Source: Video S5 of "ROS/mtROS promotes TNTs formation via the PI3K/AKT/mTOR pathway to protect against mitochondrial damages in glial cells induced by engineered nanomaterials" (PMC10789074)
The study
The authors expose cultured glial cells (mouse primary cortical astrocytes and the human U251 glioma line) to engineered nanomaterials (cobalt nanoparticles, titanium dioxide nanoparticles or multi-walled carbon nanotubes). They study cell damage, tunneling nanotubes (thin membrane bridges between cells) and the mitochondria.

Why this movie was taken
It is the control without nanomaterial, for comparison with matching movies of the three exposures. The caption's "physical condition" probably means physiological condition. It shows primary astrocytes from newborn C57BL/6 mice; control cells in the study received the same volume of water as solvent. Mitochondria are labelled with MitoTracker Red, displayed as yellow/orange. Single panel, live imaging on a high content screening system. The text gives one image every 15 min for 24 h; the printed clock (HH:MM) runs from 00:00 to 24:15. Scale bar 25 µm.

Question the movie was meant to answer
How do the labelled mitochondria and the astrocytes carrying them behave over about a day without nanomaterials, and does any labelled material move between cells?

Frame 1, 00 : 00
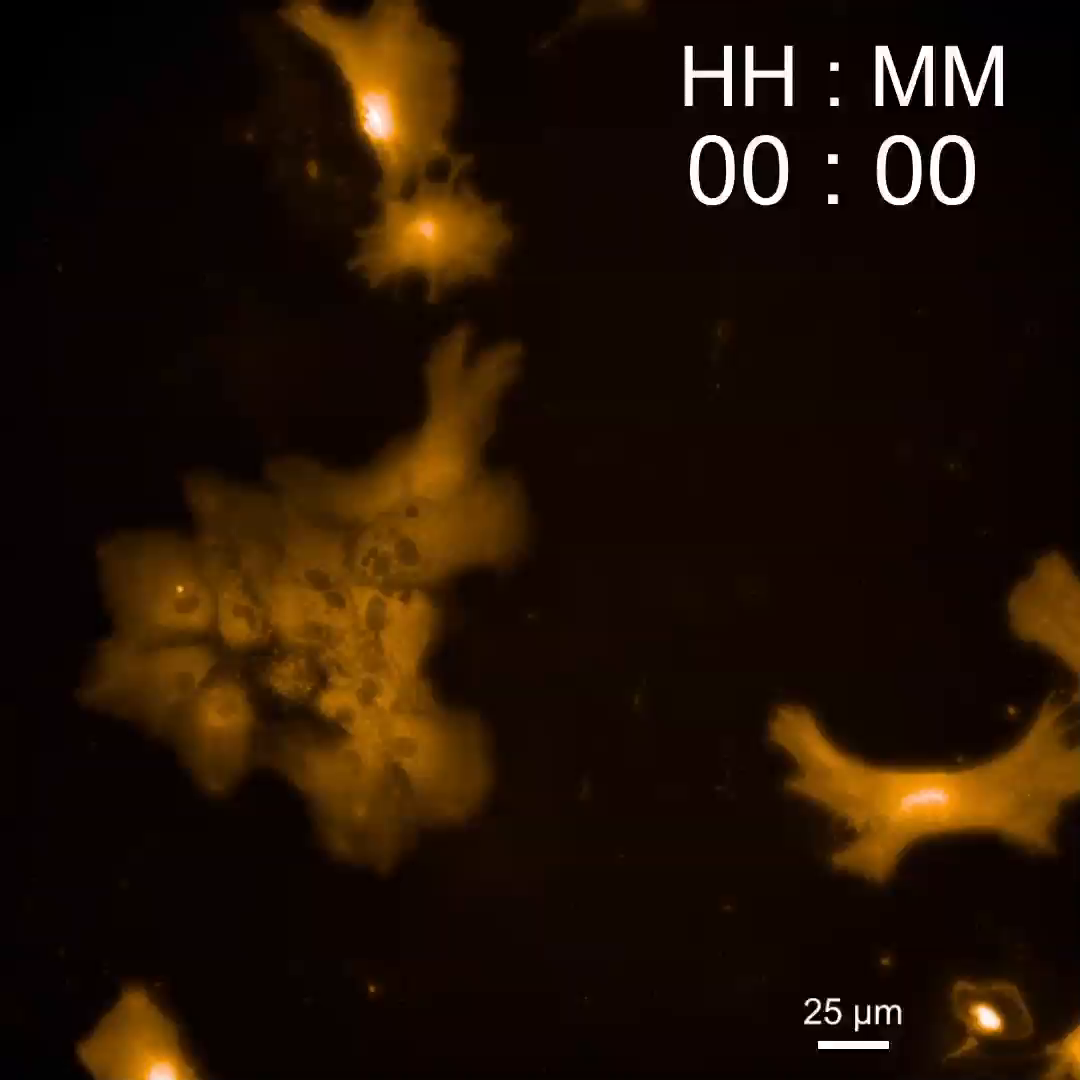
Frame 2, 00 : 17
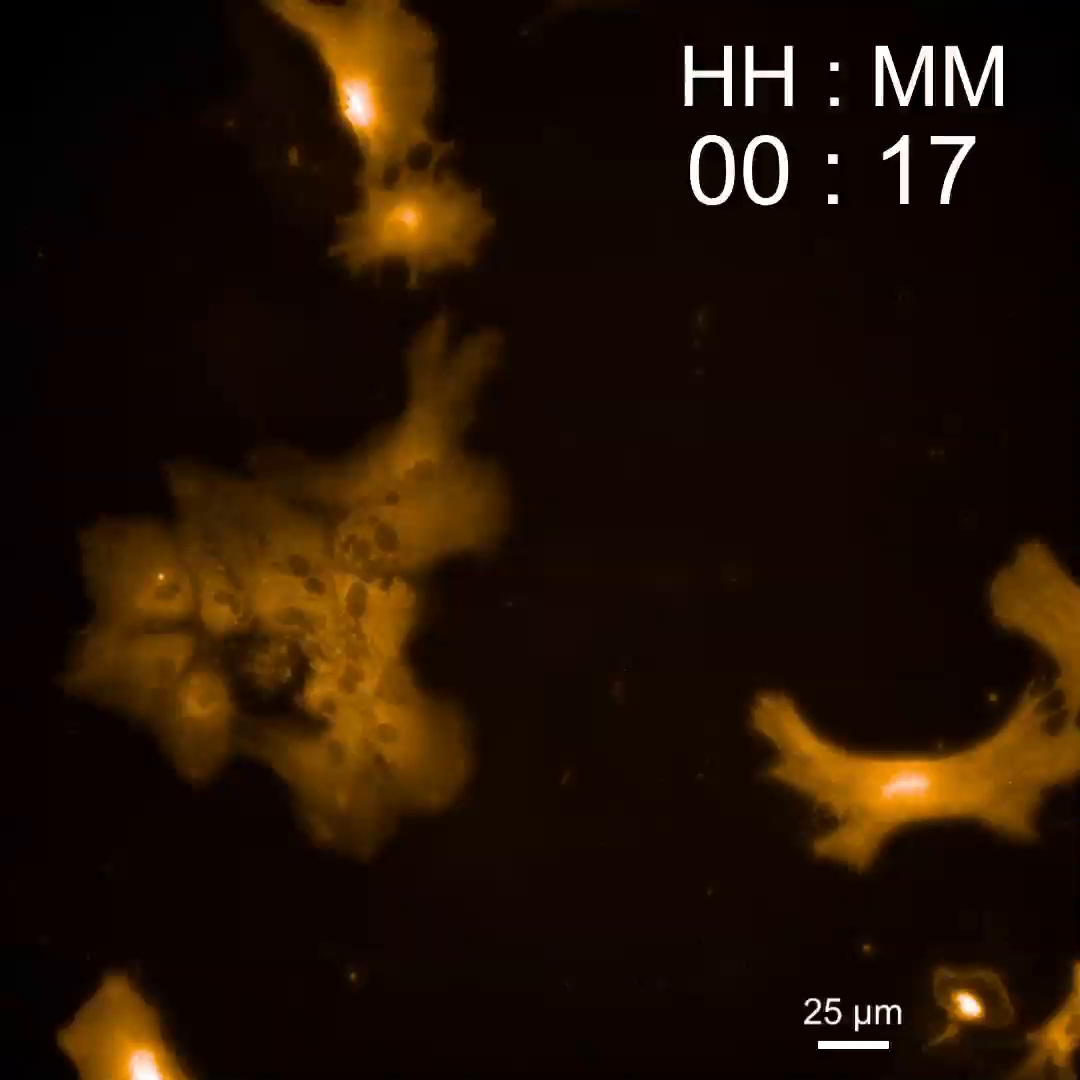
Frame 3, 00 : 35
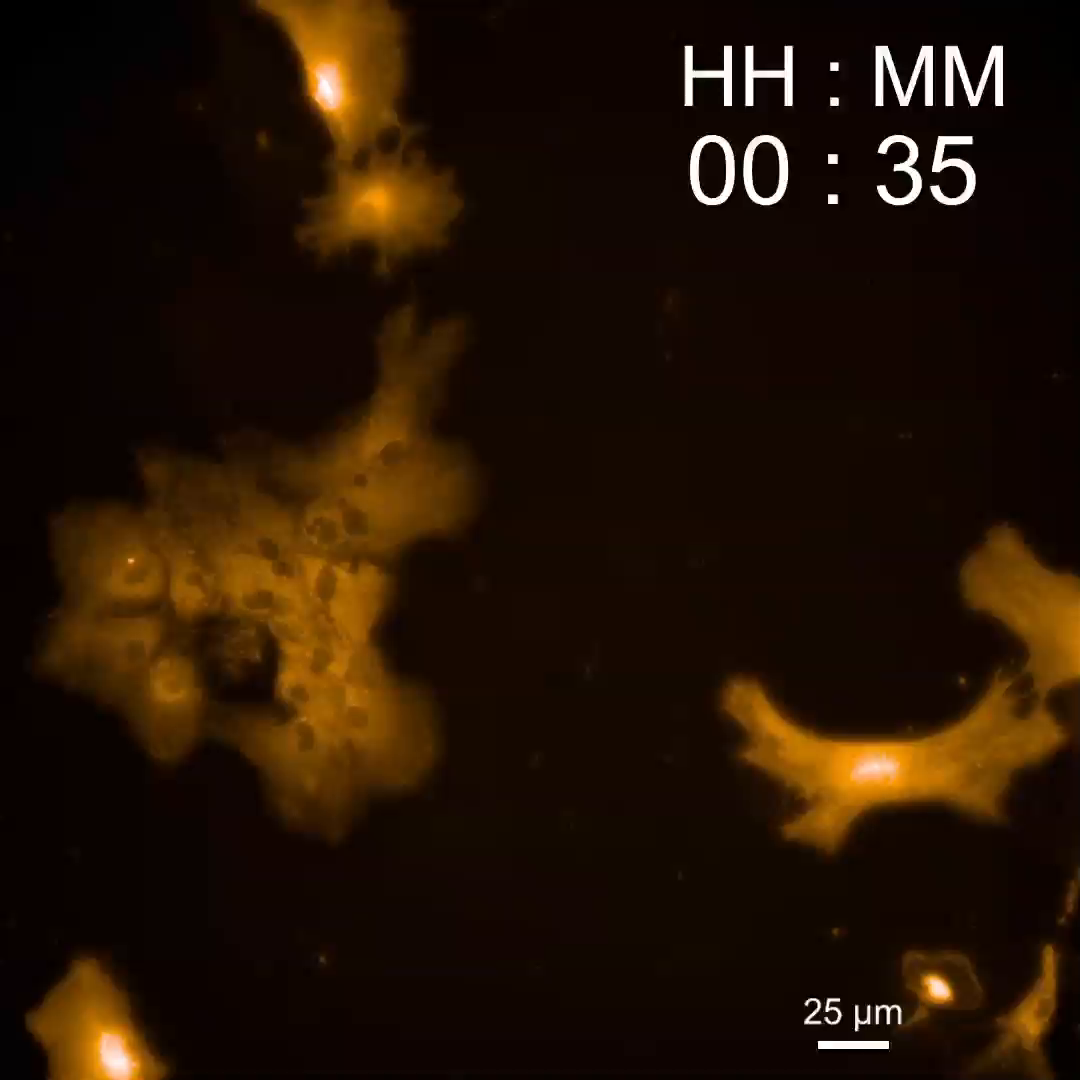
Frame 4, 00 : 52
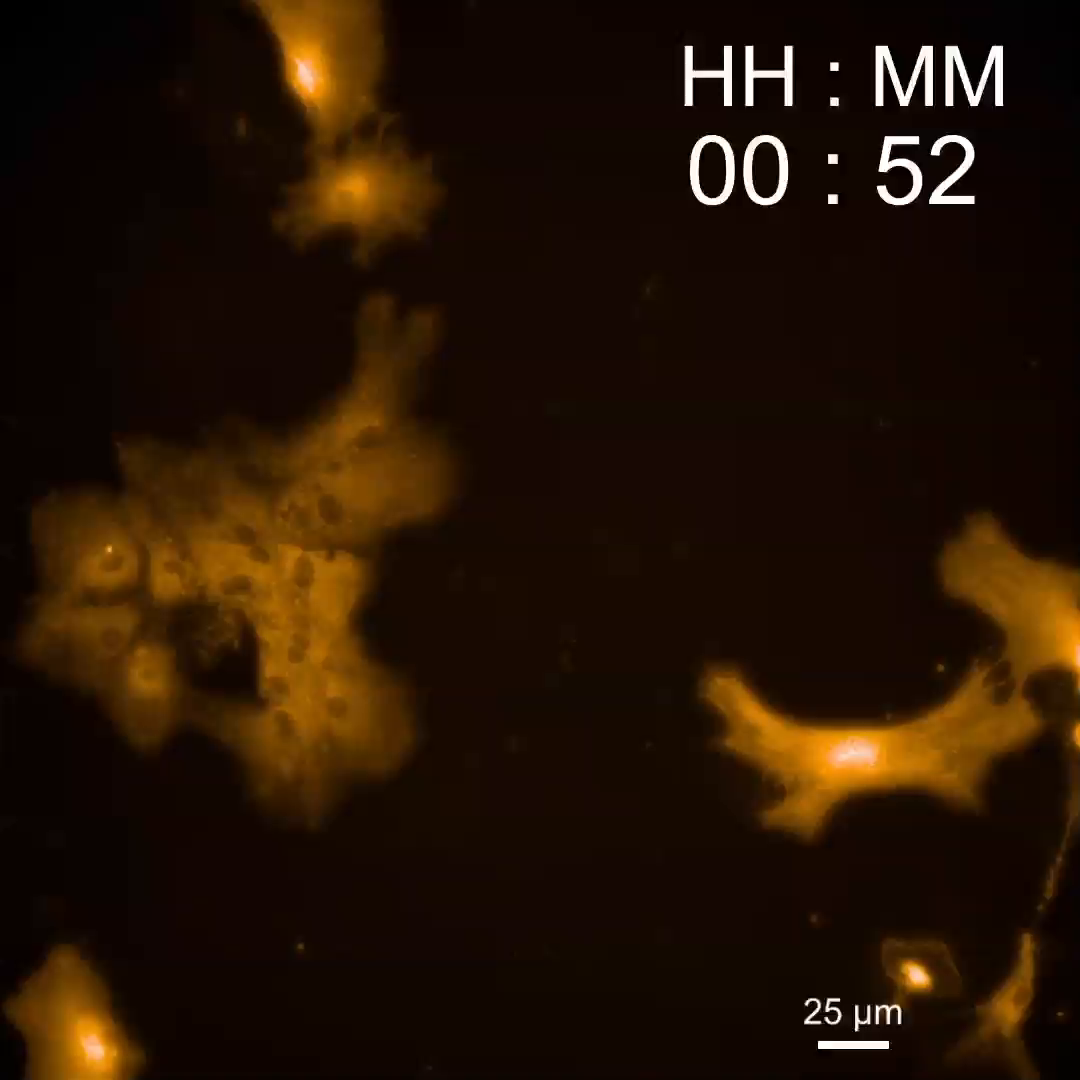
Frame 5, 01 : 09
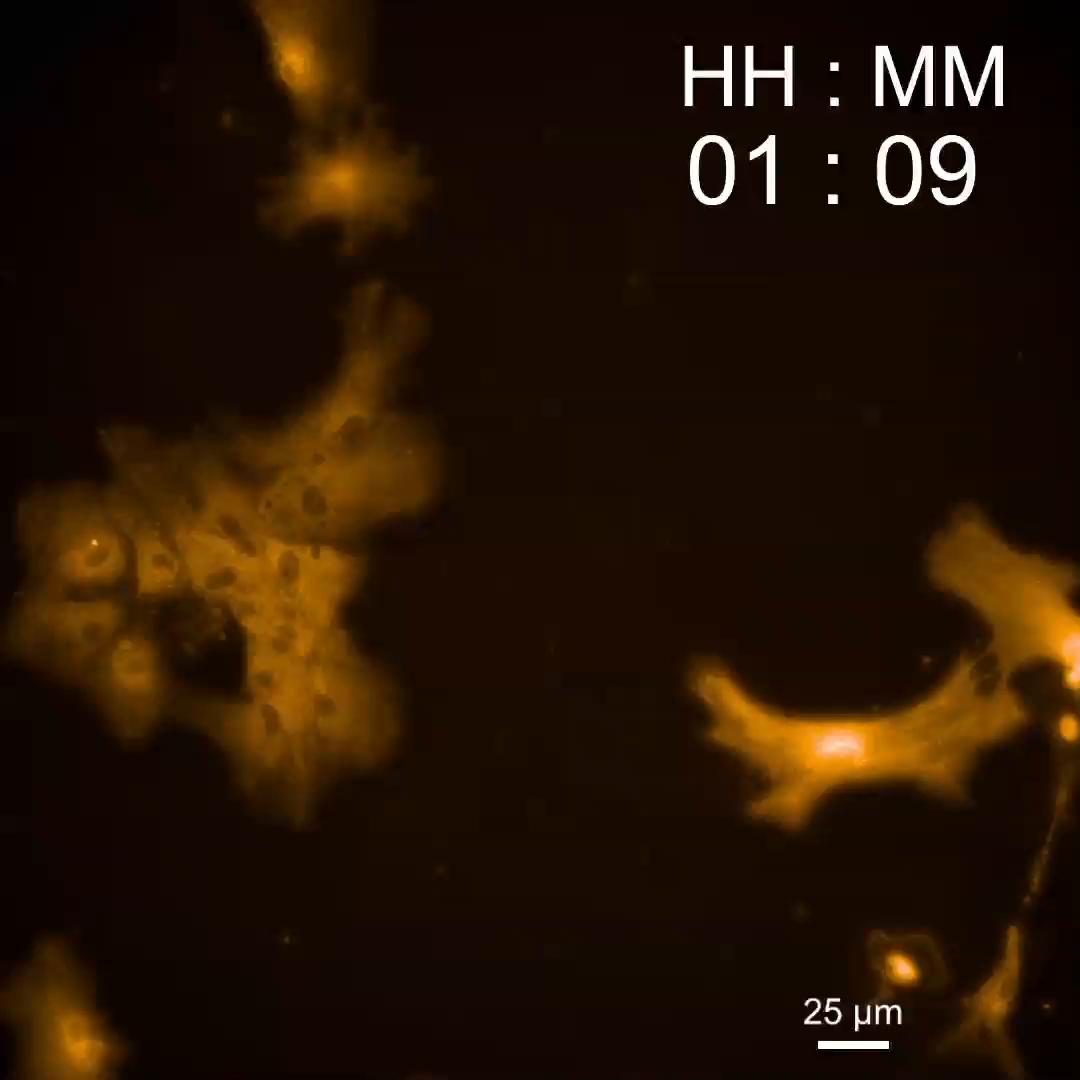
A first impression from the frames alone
Isolated bright cells lose MitoTracker signal in turn, while the island hardly fades. Seen: the larger upper and lower-left cells drop sharply by frame 5. The polarised cell keeps its intense perinuclear patch until about frame 6, then loses most of it by frame 17. The island changes little under the same exposures. Established: bleaching under uniform illumination should remove similar fractions from all cells, and potential-driven dyes can leave or redistribute on depolarisation. Inference: each heavily loaded, isolated cell may reach its own threshold, for example light-induced depolarisation or permeability transition, while island cells are protected by lower dye load or by contact. Most cells end at a similar brightness, so the control's signal depends on starting load and cell density. Comparisons of exposed and control cells could be biased by this.

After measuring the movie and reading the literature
Control astrocytes lose MitoTracker signal unequally, some late
In the untreated control all six single astrocytes measured lost 70–98% of their MitoTracker signal within five hours, four of them after a delay that simple bleaching would not give, while the cell island kept about two thirds; how bright a cell was at the start did not predict its loss, and the cause is untested.

The tests that would show a cause (varied light exposure, a transporter inhibitor, a calibrated potential dye, raw intensities) cannot be run on these movies. The tests of the first reader's rule that could be run did not support it: starting brightness does not predict greater loss, and isolation does so only loosely.

What is seen is real. With drift corrected and clipped pixels left out, all six single control cells fall to between 0.06 and 0.31 of their signal by frame 17, while the island keeps 0.63. The island therefore fades too. Four of the six, the upper, lower-left, polarised and right-hand cells, first hold or fade slowly and then fall at least three times faster; this survives shifting the boxes (9 of 9 each). The spiky and bottom-right cells fade from the start. Half-loss in single cells spreads from frame 5 to frame 11.

Across all four MitoTracker movies, delay appears in 10 of 18 single-cell regions, one doubtful, in 1 of 5 chain regions and in 1 of 14 cluster regions. Three of those movies contain nanomaterials, so there is no second control.

Bleaching alone fits the delayed cells poorly, and brightness-matched pixels of the polarised cell and the island diverge, 0.21 against 0.67. It may suffice for cells with no delay. Focus drift cannot explain the polarised cell easily, whose box sum falls to 0.24 without its edge broadening, but is not excluded for the cells that fall while the stage is still drifting.

Brighter regions kept more signal over 36 regions (rho 0.36), with mixed signs within movies. Thirteen of 18 single regions but 3 of 14 cluster regions lose more than half; compact bright single cells in the TiO2 and MWCNT movies keep 0.66 and 0.74. Cell area in ten cells gives no significant relation (rho -0.47, p=0.17), so my earlier statement about large spread cells is withdrawn.

I favour, at about 50%, a cell-specific loss of diffuse dye added to bleaching. Efflux and light-driven depolarisation are both documented for this dye in other cells and both are untested here. The nearest opened paper reports MitoTracker leaving astrocytes independently of mitochondria; another argues against leakage in its own system. The source passages and Figs 1 and 3 do not report the loss. What is left as new is the unequal, sometimes delayed timing between neighbouring cells. Its use is a caution when MitoTracker brightness is compared between cells or times in these movies.

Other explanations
1. Photobleaching alone, with unequal illumination or dye environment, about 15%. For: all cells fade; 8 of 18 single and 13 of 14 cluster regions show no delay. Against: the 4 delayed control cells, and matched pixels diverging. Unequal light changes rate but does not create a delay unless cells move through it; an island strip at a similar left-edge position kept 0.79 at f5 against 0.38 in the lower-left cell.

2. Focus drift or tilt, about 20% as main cause. For: lateral drift and early fading coincide; margins of the fading cells look softer; the lower-left and upper cells fall during the drift; island and spiky-cell texture sharpens as others fade. Against: the polarised cell's whole-box sum falls to 0.24, its edge narrows from 29 to 15 px, and it loses most after the lateral drift. No z-data, so not excluded for the early-falling cells.

3. Clipping or changing display scale, about 5%. For: bright patches are clipped (17% of the upper cell). Against: unclipped pixels used; cells in one frame diverge. The background rise looks additive, present in control and TiO2 but not in Co or MWCNT.

4. Movement or thickness change, about 10%. For: some boxes clearly move off or onto cells (Co bottom-left, island arm); cells later retract. Against: the polarised cell keeps its outline while losing about three quarters.

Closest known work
Nearest opened: PMC13030966 (passages). MitoTracker leaves astrocytes and reaches neurons independently of mitochondria; P-glycoprotein efflux suggested as one possible route. Same: astrocytes, dye leaving. Differs: measures gain in neurons; the passages read do not describe delayed loss in donor cells.

PMC5867146 (opened, passages): MitoTracker Red is expelled by P-glycoprotein in overexpressing cancer cells. Differs: cancer lines, no per-cell timing in the passages read.

PMC6009383 (opened, only abstract available): irradiated CMXRos makes non-irradiated mitochondria of the same cell lose potential. Differs: deliberate laser irradiation, cells become apoptotic.

PMC10917768 (opened, passages): Mitotracker Red is unreliable as a transfer marker, but washing argued against dye leakage as the cause there; this speaks against a simple leakage reading.

Not opened, search abstracts only: PMC12464782 (covalent probe with 10-fold better label stability); PMC9146742 (laser light with TMRM opens the permeability pore).

Left as new: only the unequal, sometimes delayed timing between neighbouring astrocytes in one control field, with similar cases in exposed cultures.

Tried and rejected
- Brightness as predictor: not supported.
- Large size as predictor: not significant, n=10, and the spiky cell contradicts it. An earlier automatic area attempt merged cells.
- Background rise as released dye: near-uniform, and absent in two movies where cells also fade.
- Edge dimming as sole cause of the lower-left fall: island left strip keeps 0.79 at f5.
- Single versus cluster (0.26 v 0.65, p=0.0008) is exploratory: hand-placed regions, several per cluster, chain cells left out, exposed and control pooled; the regions are not independent and p is optimistic.
- The delay criterion was set after seeing the traces, so its counts describe and do not confirm.
- DiD spots as a consequence of dye loss: counterexamples.

